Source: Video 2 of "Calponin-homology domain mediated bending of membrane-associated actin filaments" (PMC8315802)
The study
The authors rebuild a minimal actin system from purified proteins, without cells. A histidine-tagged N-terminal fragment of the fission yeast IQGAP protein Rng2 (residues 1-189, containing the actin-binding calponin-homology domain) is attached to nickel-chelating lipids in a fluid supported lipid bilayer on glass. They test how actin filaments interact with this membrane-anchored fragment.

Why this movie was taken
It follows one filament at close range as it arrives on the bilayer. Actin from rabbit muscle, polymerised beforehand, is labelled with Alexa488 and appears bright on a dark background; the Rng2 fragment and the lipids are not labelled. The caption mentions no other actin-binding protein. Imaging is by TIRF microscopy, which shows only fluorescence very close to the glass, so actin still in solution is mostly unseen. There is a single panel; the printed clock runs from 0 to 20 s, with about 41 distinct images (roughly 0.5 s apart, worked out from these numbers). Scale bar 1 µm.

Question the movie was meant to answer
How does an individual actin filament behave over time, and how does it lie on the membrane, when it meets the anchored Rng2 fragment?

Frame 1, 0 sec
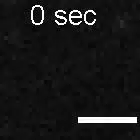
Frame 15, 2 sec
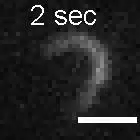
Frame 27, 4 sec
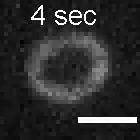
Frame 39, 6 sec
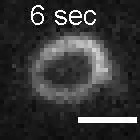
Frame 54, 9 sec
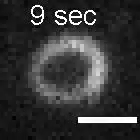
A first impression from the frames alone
A single stiff actin filament bends into a closed submicron ring within about four seconds of landing, with no motor in the system. Seen: a nearly straight filament at 1 s becomes a hook at 2 s, and during the fourth second a ring of roughly 0.5 µm radius that persists to 20 s. Known: free actin has a persistence length of about 10 µm, so a lasting ring this tight is not a thermal shape and should spring open if released. No motor, crosslinker or other actin-binding protein is mentioned, and the filament is prepolymerised. Inference: many side contacts with the membrane-anchored Rng2 fragment probably bias and hold the bend. A small gain per actin subunit would be enough. If so, a simple actin-binding domain could set filament curvature, which would matter for how a contractile ring is laid out along a membrane.

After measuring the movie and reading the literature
Membrane-bound Rng2 fragment can curl actin into rings
One normally stiff actin filament curls into a loop about one micrometre wide within about four seconds of reaching a membrane carrying a piece of the yeast protein Rng2, with no motor listed; the paper already reports this as its main result, and most filaments in its wide-field movie bend far less.

What is untested comes first. I found no fragment-release test, no bare-bilayer movie and no solution-only ring assay. Cause therefore rests on the authors' control figures, and how each contact bends actin is not shown.

The event itself is real, in 1 of 1 filament. It comes into view almost straight at 1 s, is a hook at 2 s and overlaps its own start at about 4 s. The traced radius falls from about 1.15 µm (frame 6) to 0.50 µm (frame 15), and cover reaches 360 degrees at frame 24. The loop stays near 0.46-0.49 µm to 20 s. Two words need tightening. It is wound, not sealed: its light roughly doubles later, as expected for a second turn, though a second filament is possible. And TIRF shows filament near the glass, not binding, so landing before bending is not established.

Tight bends appear in 5 of 5 other curly movies, but four are chosen close-ups. In the wide-field Video 1, my unselected count finds 7 of 40 open, unbranched filaments at 1 per µm or more, with a median of 0.54, close to the paper's ezrin mean. That count leaves out closed loops, which my detector missed. The published 1.7 per µm was fitted rings first, tightest first, unmasked. So the fragment can make rings; the movies do not show that it rings most filaments.

The controls still favour the anchored fragment. Alpha-actinin and ezrin tethers give lower curvature, and formin-grown actin lies straight on ezrin but curls on curly. In 14 of 14 labelled filaments the bend is anticlockwise from the plus end. Bending to this radius costs about 62 kT per turn but only 0.05 kT per subunit, so many weak contacts could pay; that is arithmetic, not a test.

Other results count against a tidy story. A Video 5 filament has an inflection. The glass control differs strongly between replicates, so the need for mobility is less firm than stated. Labelled curly is hardly enriched under curved filaments before myosin, though only a few percent would be expected. Fragment bound in solution remains an open contributor: curly was added after actin, and the domain supertwists actin in solution.

The finding is the source paper's headline and is repeated in a 2023 review. Nothing in it is new, so interest is low.

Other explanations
Percentages are for each as the sufficient cause.
1. Fragment bound in solution kinks or supertwists the filament and the membrane only flattens it: about 8% alone, more as a contributor. For: curly was added after actin in the typical protocol; Rng2CHD in solution supertwists and kinks actin. Against: glass-fixed curly bends less, but that control varies by replicate and is not a solution-only test. Untested.
2. Thermal loop held after chance contact: about 2%. Against: 62 kT cost, 14/14 handedness. Unselected curvature in Video 1 overlapping ezrin means many filaments need no special cause, but not R = 0.5 µm loops.
3. Intrinsic or damaged actin shape: about 1%. Against: straight on alpha-actinin and on ezrin with formin. Release untested.
4. End crosslinking as with anillin: about 1%. Against: R is already 0.50-0.59 µm before the ends meet (frames 12-15); authors argue the same.
5. Hidden motor: under 1%. Myosin is added only in a later experiment and acts after 10-15 min.
6. Flow or imaging artefact: under 1%. Both filaments in Video 4 curl anticlockwise from the marked end at different orientations.

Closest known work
PMC8315802 (opened): the source paper; same filament, same finding, same proposed cause. Nothing is left as new in the finding itself.
PMC9610768 (passages opened): the same domain in solution at sparse binding supertwists actin and makes local kinks; no membrane rings; cites Palani 2021 for rings.
PMC10111394 (passages opened): review listing IQGAP among actin-bending proteins, citing Palani 2021.
PMC8319318 (passages opened): anillin constricts rings of actin bundles without myosin; crosslinked bundles, not a single filament.
PMC7616522 (not opened, abstract only): methods for actin cortices on supported bilayers.

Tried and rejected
Splice or repeats: only regular triplication. Noise: ring peak more than 20 times blank SD. Circle fits for frames 3-9 in a check are not meaningful for short open pieces; the traced ridge was used. Fit rms in a check reflects blur and was not used as roundness.
Automatic ring count in Video 1 failed its positive control: it returned 0 loops at frame 50 although a ring is visible by eye, so no ring fraction is given. The open-filament curvatures in a check did recover tight arcs (1.69, 2.59 per µm), but omit loops, pieces under 1.2 µm and 9 branched objects, so 7/40 underestimates tight bending.
Handedness in Video 2: clockwise in the image from the first-landed end, fitting the rule only if that is the minus end; unlabelled, not testable.

